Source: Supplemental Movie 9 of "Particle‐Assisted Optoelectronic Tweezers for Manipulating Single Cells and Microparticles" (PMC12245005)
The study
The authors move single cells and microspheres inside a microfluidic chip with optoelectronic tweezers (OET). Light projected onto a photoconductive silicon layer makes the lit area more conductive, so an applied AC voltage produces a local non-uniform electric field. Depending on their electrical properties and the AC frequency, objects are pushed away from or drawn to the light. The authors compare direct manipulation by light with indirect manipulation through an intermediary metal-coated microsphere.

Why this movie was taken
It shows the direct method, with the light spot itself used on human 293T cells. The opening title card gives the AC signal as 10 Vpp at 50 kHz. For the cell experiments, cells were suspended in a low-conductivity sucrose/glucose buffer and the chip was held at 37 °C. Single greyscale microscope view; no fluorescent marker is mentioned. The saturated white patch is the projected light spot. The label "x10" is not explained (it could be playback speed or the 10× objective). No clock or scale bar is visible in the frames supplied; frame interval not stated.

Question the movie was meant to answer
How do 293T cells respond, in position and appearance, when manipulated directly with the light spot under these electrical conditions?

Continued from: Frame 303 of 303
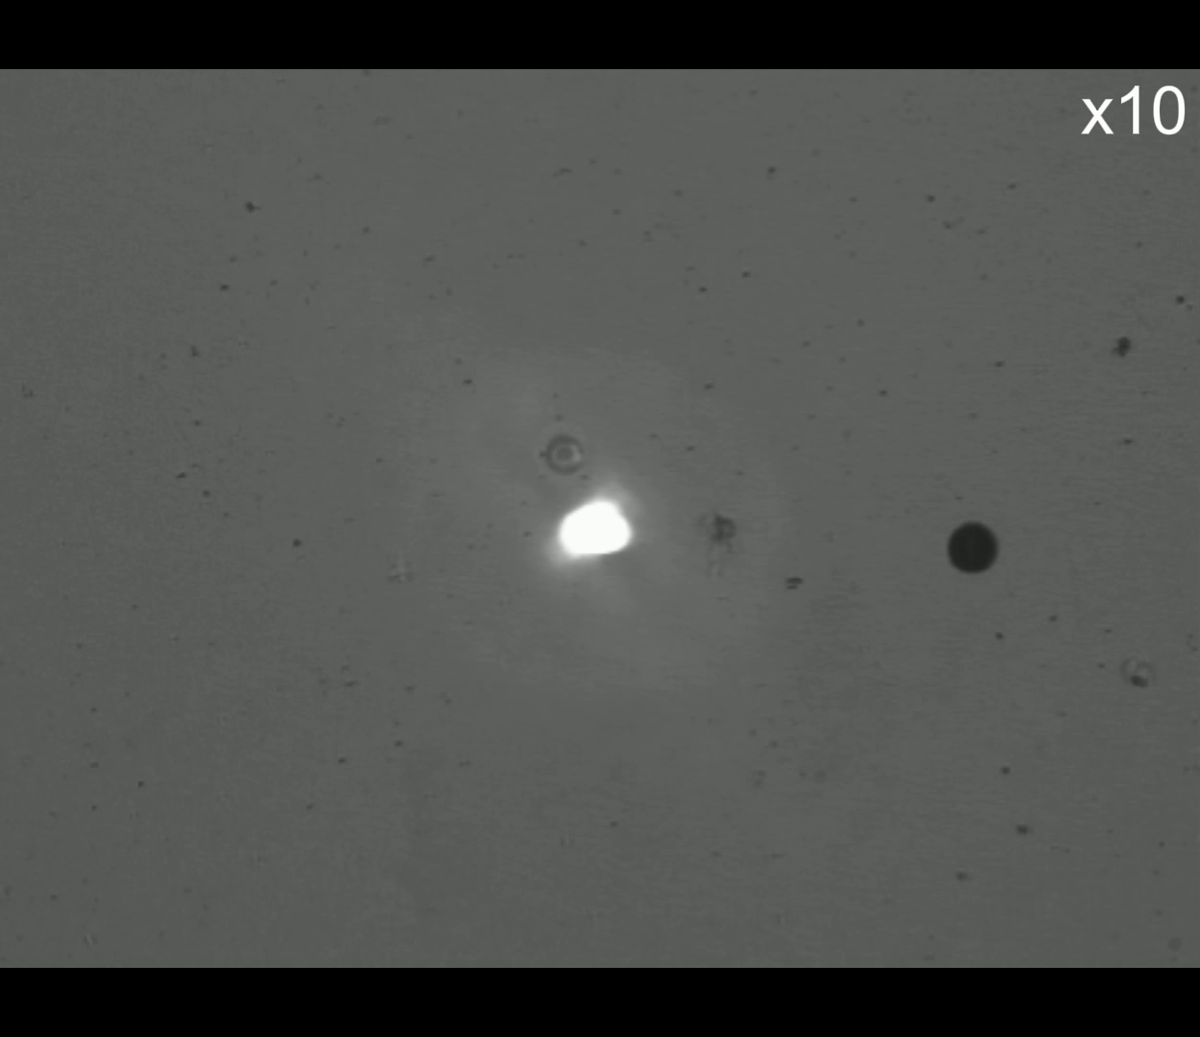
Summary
A detached 293T cell is a conductive cytoplasm inside an insulating membrane. Where light makes the silicon conductive, the uneven AC field both moves the cell and loads its membrane. Times are frame numbers, as no clock is shown; "x10" is probably playback speed, because a sister movie marked "x2.5" shows cells of the same apparent size. Its scale bar would make this cell about 14–15 µm wide.

After the title card, the cell is rounded, dark-rimmed and refractile (91). From 107 to 249 it is herded ahead of the spot and turns as the light changes flank, as expected of negative dielectrophoresis, although local flow may contribute. Its width and contrast stay nearly constant, even after contact at 170.

At about 250, touching the light, the cell reverses and moves into it. It stays hidden and is carried back until 264. It emerges slightly wider (266), its bright centre fades (267–269), and it is overrun again (270). Uncovered, it is nearly a fifth wider (273–277), then about a quarter wider and flat grey (287–303), and only weakly repelled.

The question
Direct light repels and steers the intact cell, but does not keep it safe: at close contact repulsion flips to attraction, and the cell then swells, loses its refractile centre and half-loses its rim. Its outline widens by about a quarter, roughly a doubling of volume if spherical, without recovery. The microsphere keeps its size and edge, and an intact 293T cell moved through a microsphere in a sister movie (250 kHz) keeps the starting size and bright centre. This strongly supports lasting permeabilisation with swelling, the probable meaning of "lysis" here. Bursting is not seen, and death is not proven without a viability dye. A change in the cell's own height could contribute to its look.

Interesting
First, the order is attraction, then fading and swelling, then weak repulsion. A porated membrane would expose the conductive interior (attraction), then let ions run down into the buffer (weak response). Confidence is moderate, because inward flow could also pull the cell in. Tracer beads and a fluorescent ion or dye reporter filmed with the reversal would test it.

Second, the sister movie at 10 Vpp shows a 293T cell repelled at 50 kHz but drawn into the light at 250 kHz, emerging without obvious swelling. Being covered by light is therefore not damaging in itself; frequency probably matters, since the voltage across a membrane falls as frequency rises (modelled for blood cells on a light-patterned chip, PMC4441254). Confidence is moderate, as exposure times and optics differ. Propidium iodide uptake at both frequencies, with light-only and field-only controls, would separate electrical from heating damage.

Third, sucrose too large to enter small pores blocks swelling of electroporated cells in other work (PMC3720895), yet this cell swells in sucrose/glucose buffer. Its pores may be wide enough to pass sugars while proteins stay trapped. Confidence is low to moderate, because a height change could mimic some widening and the buffer's osmolarity is unknown. Larger osmolytes in the buffer, with z-stacks or quantitative phase imaging, would distinguish these.

